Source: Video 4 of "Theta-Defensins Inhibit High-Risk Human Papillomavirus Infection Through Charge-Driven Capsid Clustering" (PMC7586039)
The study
The authors test whether RTD-1, a small, positively charged, cyclic 18-amino-acid defensin peptide from rhesus macaques, affects infection by high-risk human papillomaviruses, and whether it acts on the viral capsid or on the host cell.

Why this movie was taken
It is one of five runs on a NanoSight NS300, a light-scattering instrument that films particles in liquid in a flow cell for nanoparticle tracking analysis. Here HPV16 virus-like particles (VLPs, capsids made from viral proteins in a baculovirus system) were incubated with 5 μg/ml RTD-1. The companion runs are VLPs alone, VLPs with 1 or 2 μg/ml RTD-1, and RTD-1 alone at 5 μg/ml. There are no cells, and no fluorescent label is described: bright signal on the dark field is scattered light. Single panel, 640 by 480 pixels, 500 frames; no clock or scale bar is shown, and the frame interval is not stated.

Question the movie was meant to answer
What are the number, size and appearance of the light-scattering particles in a VLP sample incubated with this dose of RTD-1?

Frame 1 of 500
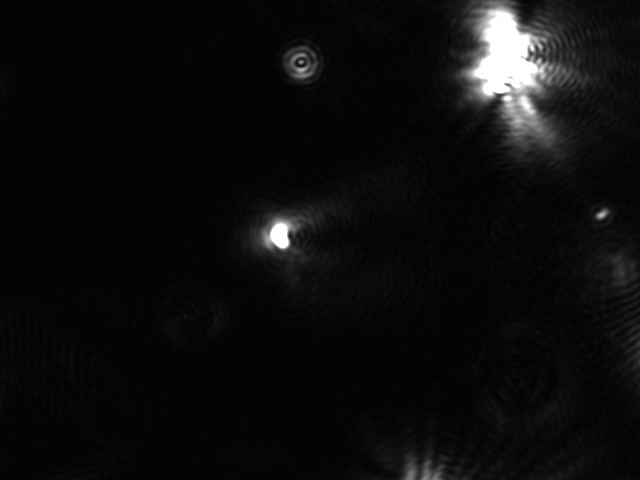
HPV16 VLPs are empty, roughly 55 nm shells in which 72 pentamers of the L1 protein form an icosahedral coat; without cells, anything that happens here must involve capsid, peptide and buffer alone. RTD-1 is a compact ring stapled by three disulfides and carrying about five positive charges, so it could bind acidic patches on L1 and bridge capsids or weaken their repulsion. Two α-defensins aggregate BK polyomavirus, although α-defensin HD5 mainly stabilises other non-enveloped capsids, including HPV's (PMC6755940), so clumping is not a foregone result. The run asks whether VLPs stay dispersed at 5 μg/ml.

Dispersed VLPs should appear as many faint, jittering points, since scattering from such small particles rises with about the sixth power of diameter, and the companion VLP-only run shows just that: tens of weak, wandering points among a few strong ones. Here, instead, a few very strong scatterers dominate: one large, irregular, saturated mass, a smaller saturated body and a couple of compact particles, one ringed because it lies out of focus. The liquid between them, including the close-up, shows almost no points. Capsids have probably been gathered into large aggregates, already present as filming begins. The RTD-1-only run is nearly empty, which makes clumps of peptide alone an unlikely source, but glare or different camera settings could still hide free VLPs, and scattering cannot identify what a clump contains.

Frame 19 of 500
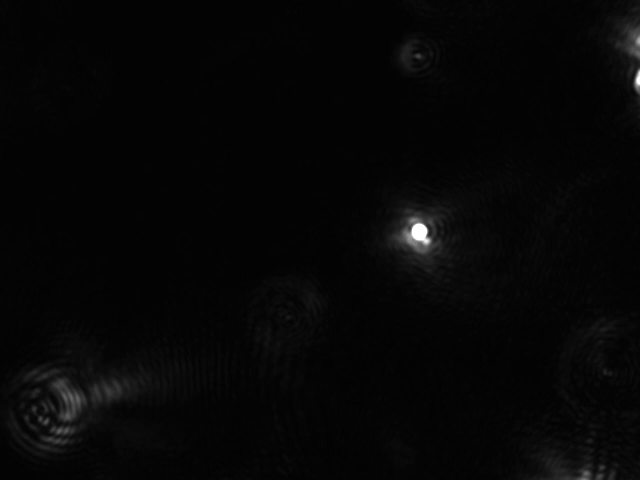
The aggregates are being carried through the flow cell as intact bodies; none visibly merges or breaks apart. All the bodies drift the same way, so bulk liquid flow dominates their motion and Brownian jitter is slight, as expected for particles far larger than a 55 nm capsid. Their somewhat different speeds probably reflect different depths in the flow. The largest mass has almost left the field, while another strong scatterer enters upstream, out of focus and ringed.

The central body alternates between one lobe and two, and the large mass repeatedly changes outline, with a compact lobe that travels alongside it. This fits irregular clumps tumbling and scattering differently at each orientation, as peptide-bridged capsids might, rather than clumps growing or shedding material.

With the large mass nearly gone, the liquid it vacated still shows no field of fine points, which weakens my earlier suggestion that glare hid dispersed VLPs. Low camera sensitivity could still hide them, and the clumps' composition remains unproven.

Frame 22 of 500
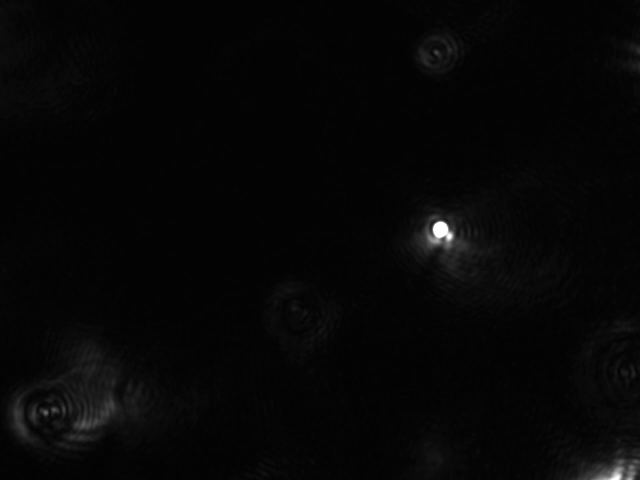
The aggregates stay intact and keep being carried downstream by the bulk flow, and over these few frames none visibly grows, joins another or sheds material. The central aggregate goes from one dominant spot to two nearly equal lobes and back to one with a weak side lobe, so it has neither split nor fused. Its lobes keep roughly the same alignment while their brightness changes sharply. My earlier word "tumbling" was therefore too strong: laser light scattered from different parts of an irregular clump interferes, so a slight rotation is probably enough. Coherent light can also make a lobed pattern, so the lobes need not be separate masses of capsids.

The largest mass has now all but left, and even with the frame brightened, no population of fine, jittering points appears between the remaining bodies. This again fits few free, detectable VLPs, probably because they are held in aggregates, though single capsids could still fall below the camera's sensitivity.

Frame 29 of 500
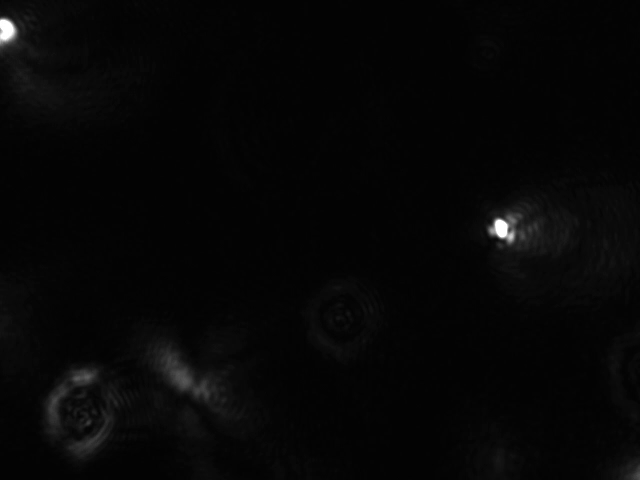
The flow keeps bringing in new large scatterers: a few frames after the biggest mass has left the field, another saturated body enters upstream. Repeated arrivals make a single stray contaminant less likely and fit aggregates spread through the sample, probably RTD-1-bridged VLPs, although composition is still unproven.

The central aggregate goes from one dominant spot through an elongated, angled form to a cluster of several lobes, and its bright axis turns. I played down tumbling too much earlier; this aggregate is probably rotating, with interference adding to the lobes. A small ringed particle fades almost away, returns, then fades again, so it is not dissolving; an uneven particle turning in the laser would probably do this.

Near the edge upstream, the gap widens between a ringed body and the hazy patch just downstream. The patch was already there, so these are probably bodies at different depths carried at different speeds, rather than a clump shedding capsids. The liquid between still shows no fine jittering points.

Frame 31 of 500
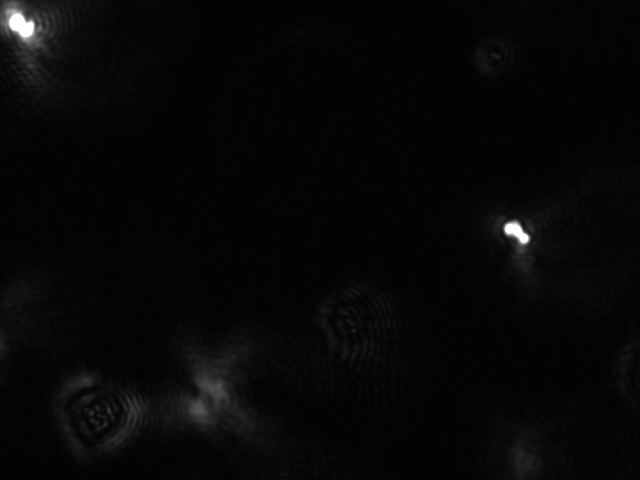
The aggregates keep drifting downstream intact, while their scattering changes from frame to frame too fast to be growth or breakdown. The central one flares into a cluster of lobes with a broad fan of light, then one frame later shows only two joined lobes; a ringed body upstream dims and recovers just as quickly. Irregular bodies turning in the laser would do this, whereas a 55 nm capsid, far smaller than the wavelength, would give a single spot when in focus. The two-lobed form is therefore probably one orientation of a clump, not loss of capsids. Sizing by tracking also becomes unreliable here, because lobes could be counted as separate particles.

The hazy patch still outpaces the ringed body behind it, supporting different depths in the flow. The newest saturated body is now further in and also lobed, so irregular scatterers recur in this sample. Fine jittering points remain undetected, consistent with RTD-1-bridged VLPs but not proof of it.

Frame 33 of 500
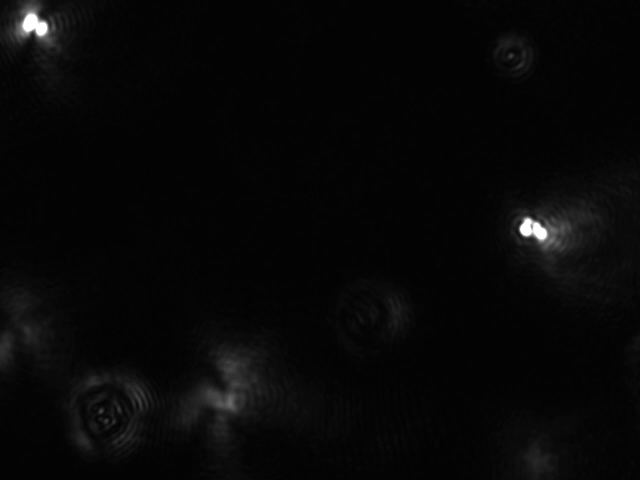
The aggregates are still riding the flow intact, and each one's scattering changes on its own schedule. The central aggregate goes from two joined lobes to a tighter group of about four and regains its broad fan of light within two frames, so its simpler form was not a loss of capsids. Over the same frames, the saturated body upstream shifts its brighter lobe from one side to the other, and the small ringed particle brightens, while the ringed body ahead of the hazy patch hardly changes. A fluctuating laser would change them all together, so each body is probably turning independently, as irregular clumps would.

Another diffuse, out-of-focus scatterer is moving in at the upstream edge, so large bodies keep arriving from different depths. The slow ringed body still lags the hazy patch ahead of it. Fine jittering points remain undetected. RTD-1-bridged VLPs remain a likely explanation, but scattering cannot show whether these clumps contain capsid, peptide or both.

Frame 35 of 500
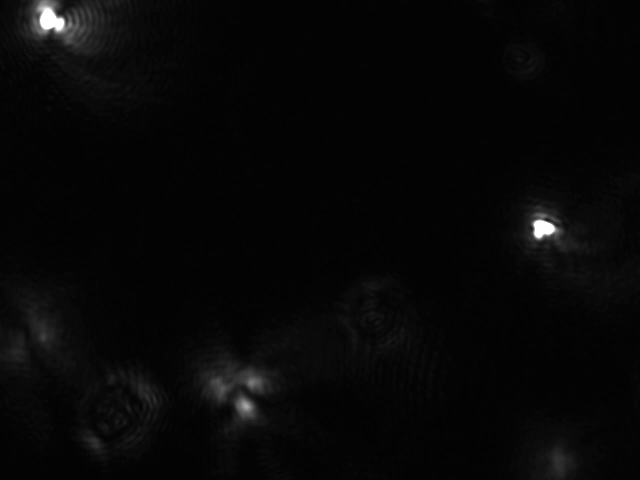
The aggregates remain intact as the flow carries them, and their changing light again comes from orientation rather than assembly. The central aggregate draws in from two separated groups of lobes to one compact, notched spot and loses most of its broad fan of light. Meanwhile the saturated body upstream briefly looks like one elongated spot, then shows two unequal lobes again as its own fan strengthens. These opposite trends under the same laser support independent turning; neither body has fused from separate clumps. The hazy patch resolves into three brighter lobes, so it too is probably an irregular clump, turning or perhaps shifting slightly in focus.

A few such bodies could hold much of the sample's capsid: a loosely packed clump 1 μm across, if these are that large, would have room for thousands of 55 nm VLPs. RTD-1 bridging would therefore lower particle number while raising size, consistent with the still-undetected fine points, though the clumps' composition remains unproven.

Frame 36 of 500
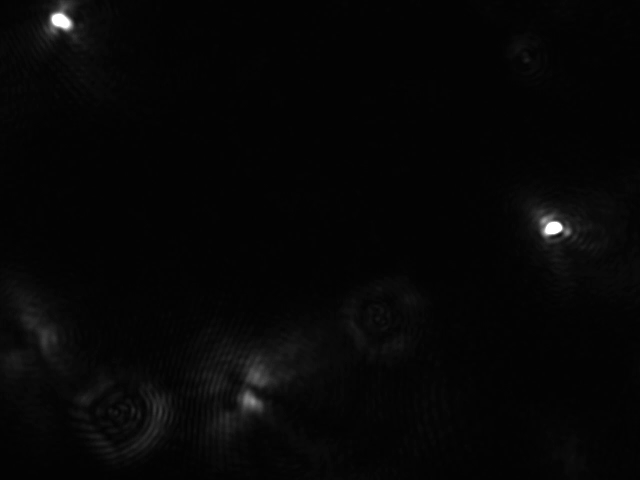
The aggregates ride on unbroken, and this single-frame step shows more turning but no assembly or breakup. The central aggregate loses its notch and becomes one oval spot with weak side lobes, while the saturated body upstream goes from two unequal lobes to one main spot, its broad fan fading. The scatterer near the downstream edge fades too, but the slow ringed body and the one ahead of the hazy patch hold their brightness, so one change in laser power still cannot explain them all. The hazy patch goes from three lobes to two with a broad fan and keeps pulling away from the slow ringed body behind it, again fitting irregular clumps at different depths.

Even brightened, the liquid between shows no fine jittering points. RTD-1 bridging of whole capsids remains probable, but scattering cannot reveal whether the 55 nm shells survive inside a clump; fallen-apart shells would also leave few detectable free particles, and their L1 could join the clumps.

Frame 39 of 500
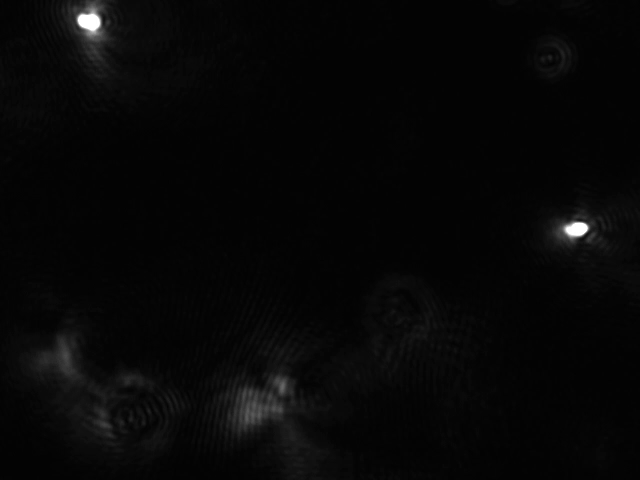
The aggregates keep moving downstream intact, and their rapid optical changes still look like turning, with no visible assembly or breakup. The saturated upstream body splits optically into two lobes and draws together again. The ringed body between it and the central aggregate brightens for one frame and then fades, and the scatterer near the downstream edge flares and almost vanishes. A clump about 1 μm across, if these are that large, would turn several degrees or more by Brownian rotation in a few hundredths of a second, and flow shear could add to this.

The diffuse upstream scatterer now overlaps the slow ringed body's halo, but both centres remain distinct, so this is not evidence of clumps joining. The hazy patch draws still further ahead of that ringed body, consistent with different depths. Fine points remain undetected, so RTD-1-bridged VLPs stay probable but unproven.

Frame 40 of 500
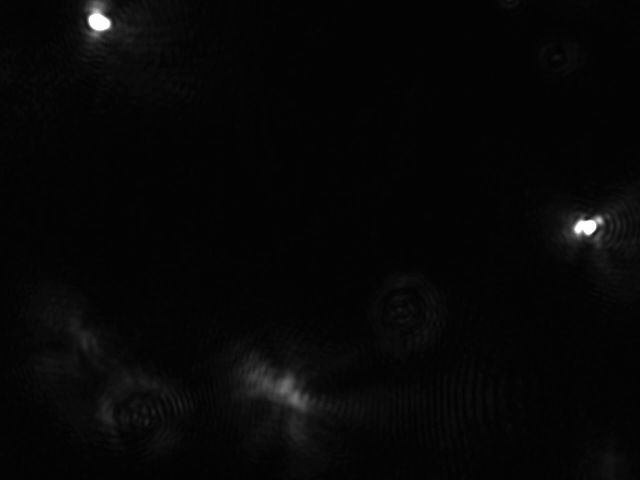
The aggregates pass through another single frame without visible assembly or breakup, though their scattering keeps rearranging. The hazy patch shows this best: two uneven bright areas become one oblique band, and a fringed fan now spreads downstream. Out of focus, a clump spreads its angular scattering pattern across the camera, so a small turn could redraw the whole patch without any capsid moving far. The patch's extent therefore cannot be read as the clump's size.

At the same time the central aggregate opens from one oval spot into two joined lobes, the saturated upstream body tightens and loses most of its fan, and the small ringed particle fades, again suggesting independent turning. A faint streak now joins the diffuse upstream scatterer to the slow ringed body's halo, but this is probably overlapping blurred light, not a bridge between clumps. RTD-1-crosslinked VLPs remain the probable identity; nothing here tests their composition, and no fine points are visible between them.

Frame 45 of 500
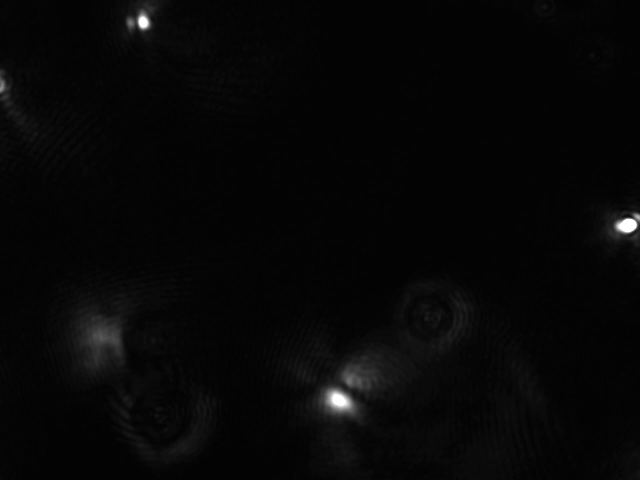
The aggregates still travel as separate bodies, and another strong scatterer is entering upstream with its own fringed fan, so the sample keeps supplying large particles. The hazy patch changes most: its oblique band gives way to a compact peak, then two dim areas, then one very bright spot beside a fainter lobe. Because the peak appears, breaks up and returns within a few frames, capsids are not condensing there. One irregular clump is probably turning, with its scattered light interfering to make the dark line between lobes.

The patch travels at roughly twice the speed of the slow ringed body behind it, strengthening the case for different flow depths. It is also approaching the ringed body ahead, but their centres stay apart and only diffuse light spans the gap. The faint upstream streak I noted has faded, supporting overlap rather than a bridge. Fine points remain undetected; RTD-1-bridged VLPs remain probable, unproven.

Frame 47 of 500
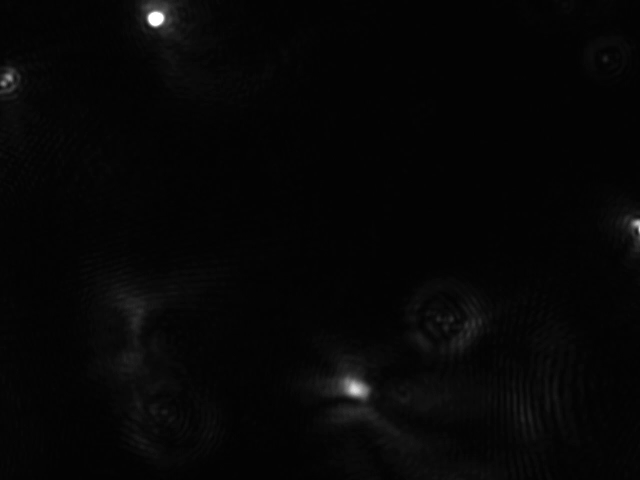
The aggregates keep travelling intact, and the hazy patch again changes too fast for capsids to be leaving or rejoining it. Its bright peak vanishes, leaving two dim lobes in line across the old axis, and one frame later a single bright spot with side streaks is back. Scattered brightness is therefore a poor guide to how much capsid this clump holds; a turning, irregular body is still the likeliest cause.

The diffuse upstream scatterer collapses to a thin, dim band, while the ringed body ahead of the patch gains a speckled core. Those specks are probably interference within the light of one rough clump, not separate VLPs. The strong scatterer entering upstream now shows as a compact ringed body, as another leaves downstream.

With much of the glare reduced, the liquid still shows no crowd of fine points. One faint small ring appears beside the patch, perhaps a smaller particle or just interference. RTD-1-bridged VLPs remain probable, unproven.

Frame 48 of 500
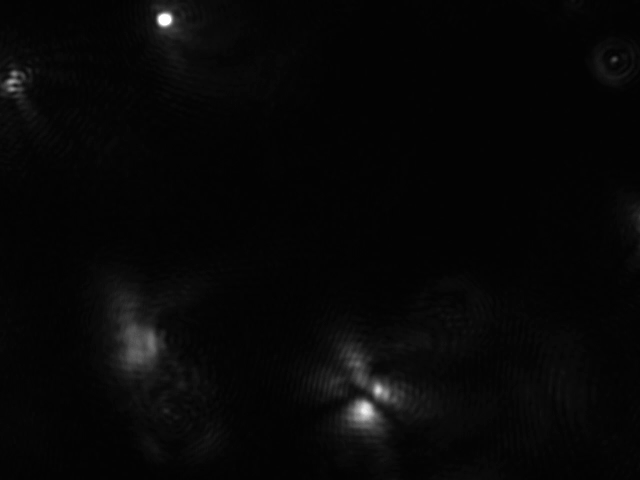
The aggregates stay intact over this single frame while the patch's scattered light rearranges sharply. Its one peak becomes at least three lobes separated by dark lines. If these were broken-off pieces, they would have had to spread apart several times farther than the steadily drifting bodies moved in the same frame, so capsid shedding is very unlikely. A small turn of one rough, out-of-focus clump could redraw the pattern at once.

The diffuse upstream scatterer swells from a thin, dim band to a broad patch, so its dimming was not loss of material. Meanwhile the ringed body with the speckled core nearly vanishes, supporting my reading of its specks as interference rather than separate VLPs. These opposite changes again suggest independent turning.

The faint small ring I noted beside the patch can no longer be separated from the patch's light, so it is not reliable evidence of a smaller particle. RTD-1-bridged VLPs remain probable, but their composition is untested.

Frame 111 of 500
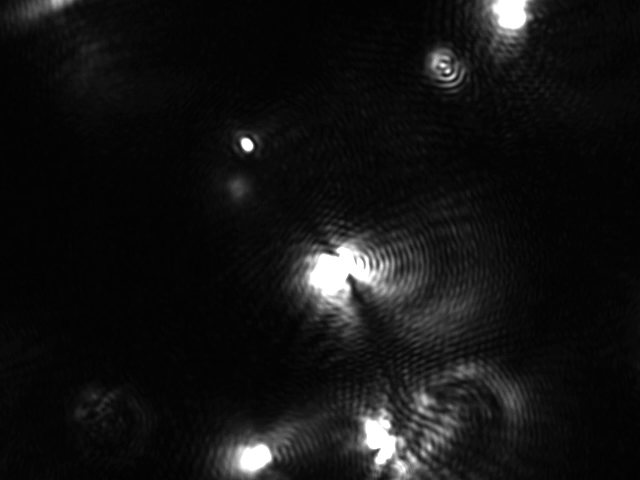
The flow keeps delivering large aggregates, so several saturated bodies now share the field, where a single compact one dominated before. All entered from upstream and none formed in view, so pre-formed clumps are abundant in this sample.

Two passings test whether these clumps stick. The diffuse scatterer whose light overlapped the slow ringed body has overtaken it and moved on. A saturated clump that entered behind another ringed body likewise drew level and is now ahead. Neither pair joined, so they probably passed at different depths without touching, which says little about stickiness.

Both hazy scatterers became saturated before leaving, while the compact body dimmed into two lobes, so a camera-gain change alone cannot explain it; turning or moving into brighter laser light probably does, without added capsids. Those two lobes recur until the body nears the exit, suggesting a two-part clump more strongly than the earlier flicker did. RTD-1-bridged VLPs remain the probable identity, though glare now makes missing fine points weaker evidence.

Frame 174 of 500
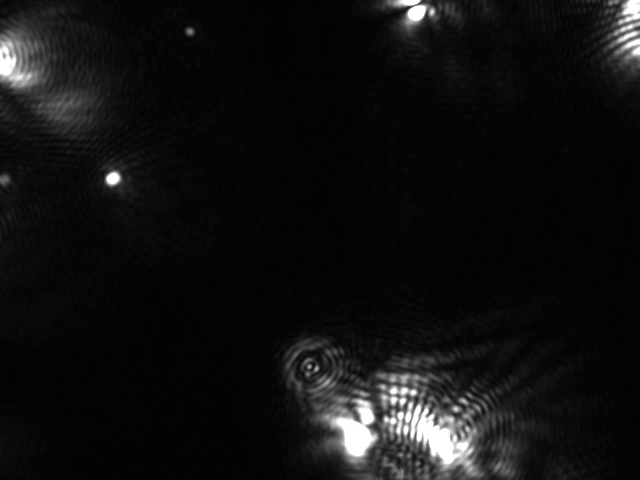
The flow clears one set of aggregates and delivers another, again with no visible assembly or breakup. Two large scatterers arrive one close behind the other, close part of the gap between them, then hold it roughly steady as both advance. The grid of bright dots between them follows interference fringes, so it is probably their overlapping coherent light rather than VLPs being released or exchanged.

The faint patch beside the compact particle brightens unevenly, flaring and fading from frame to frame, and is often saturated by the time it has outpaced that particle; it nearly goes dark for a few frames before flaring again. No visible particle joins it, and gained capsids would not vanish and return so fast, so it is probably an irregular clump turning while it moves into stronger light or better focus.

Several compact, weaker points also enter upstream, one flickering sharply after arrival. They may be smaller aggregates, suggesting a broad size range, but brightness alone cannot size them. With the central glare gone, the wide dark liquid still shows no crowd of fine points, so I give that absence more weight again. RTD-1-bridged VLPs remain probable, though single capsids may be too dim to see.

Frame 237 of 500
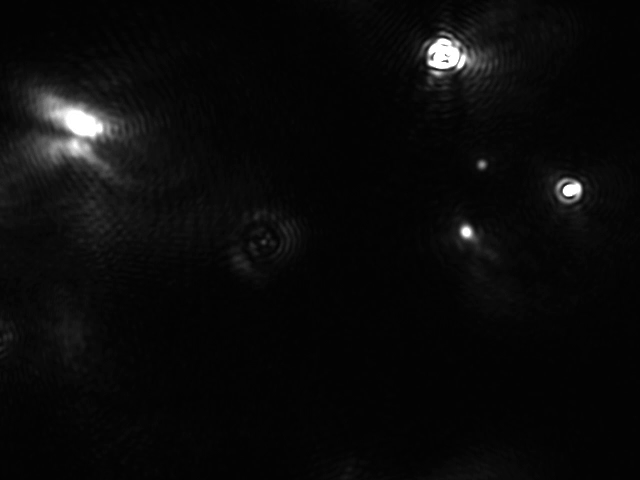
The flow replaces the large pair with a mixed population of aggregates, none of which visibly forms or breaks up. The pair leaves with its gap only modestly changed, and its dot grid leaves with it. No trail of points stays behind, which supports my reading of the dots as interference rather than released VLPs.

A size range is now better supported. One weak point stays a single spot and wanders steadily sideways, its mean squared displacement growing several times faster than that of the saturated, speckled body or a nearby compact one. Smaller particles diffuse faster, so the point is probably a smaller aggregate. It still wanders only about a quarter as fast as typical points in the VLP-only run, so, if both were filmed at the same rate, even this faint one is probably larger than most particles in untreated VLPs.

A body near that point swings repeatedly between a saturated blob and a compact spot, so neither state marks growth or dissolution; turning is likelier. The slow ringed body does dim over many frames, perhaps by leaving the focus or laser sheet. With glare low, no crowd of fine points appears, whereas VLPs alone show about thirty per equal area of dark liquid. RTD-1-bridged VLPs remain probable, composition unproven.

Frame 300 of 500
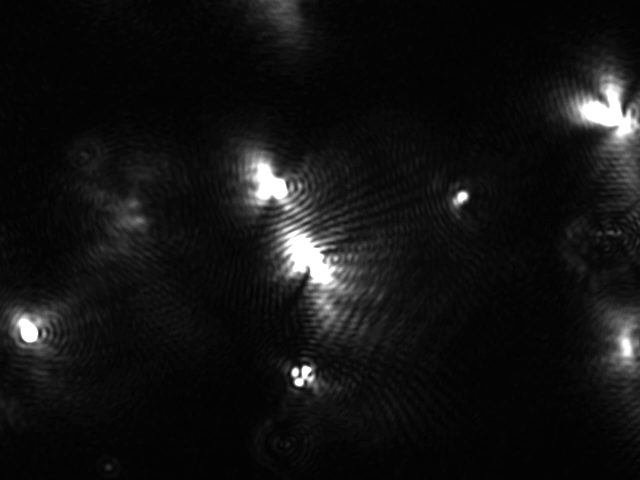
The flow brings in the most crowded set of aggregates so far, and again each clump can be followed without a visible join or break. Three bright bodies arrive close together and stay grouped as they cross, although one gradually closes part of its gap to the middle clump. The compact particle ahead of them moves at about the same rate, so shared flow explains the grouping; a rigid capsid bridge would have held the gap fixed, and the fringed light between them is probably interference.

The middle clump shortens to a compact mass and lengthens again, while its upstream-arriving neighbour changes from one spot to a broad, lobed mass. No particle is seen joining that neighbour, so turning or stronger illumination is likelier than growth. The compact particle dims to a faint point, then returns with two lobes, so it did not dissolve. The hazy body catches and slightly passes the slow ringed one without joining it.

Such uneven arrivals make particle counts depend on sampling. Glare now weakens the evidence from missing fine points; RTD-1-bridged VLPs remain probable, unproven.

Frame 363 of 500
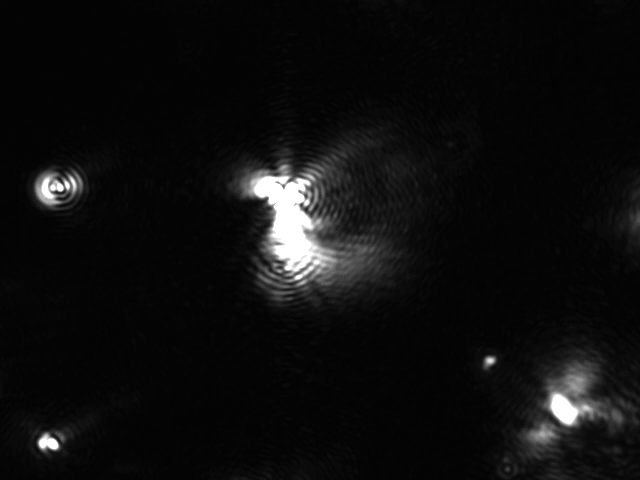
The aggregates keep streaming through, and the one possible encounter is an overtaking pass. A large saturated clump enters behind a ringed body, travels faster and draws level with it, until their light merges into one tall mass. The ringed body's fringes still show at the mass's lower end, so this is probably overlapping glare from bodies at different depths. Contact between RTD-1-coated capsids cannot be excluded until they either separate or travel on together.

The trio noted earlier leaves as separate bodies with nearly steady gaps, while its two larger members shrink to compact spots without visible fragments. This strengthens the case for independent clumps whose fringed light merely overlapped. A diffuse scatterer near a compact particle also pulls ahead without joining it, and the hazy body again brightens to saturation without visible additions.

New compact bodies arrive upstream, while the dark liquid shows no fine-point population. RTD-1-bridged VLPs remain probable, with composition untested.

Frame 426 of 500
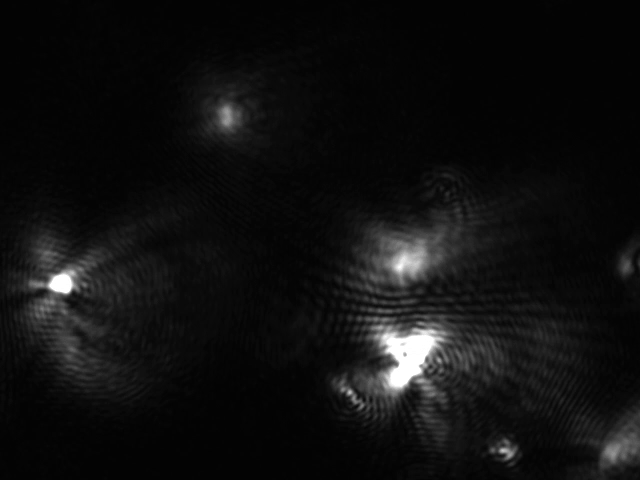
The unresolved encounter was a pass, not a fusion: the large clump pulls steadily ahead of the ringed body, which reappears whole behind it and follows it downstream. A second saturated clump then enters behind another ringed body, overlaps its light and overtakes it too, so neither pair shows RTD-1-coated capsids sticking together.

Both ringed bodies and a third one nearby travel at about the same slower speed. Similar rings suggest similar defocus, so these clumps probably share a depth in the flow, while faster ones ride elsewhere. This supports depth, rather than aggregate size, as the reason speeds differ. Such passes may not involve contact and cannot measure stickiness.

A faint scatterer beside the second clump brightens without visible additions, so illumination or turning is likelier than growth. More large bodies enter, and no fine points are visible away from the glare. Pre-formed, RTD-1-bridged VLP aggregates remain probable, but their composition is untested.

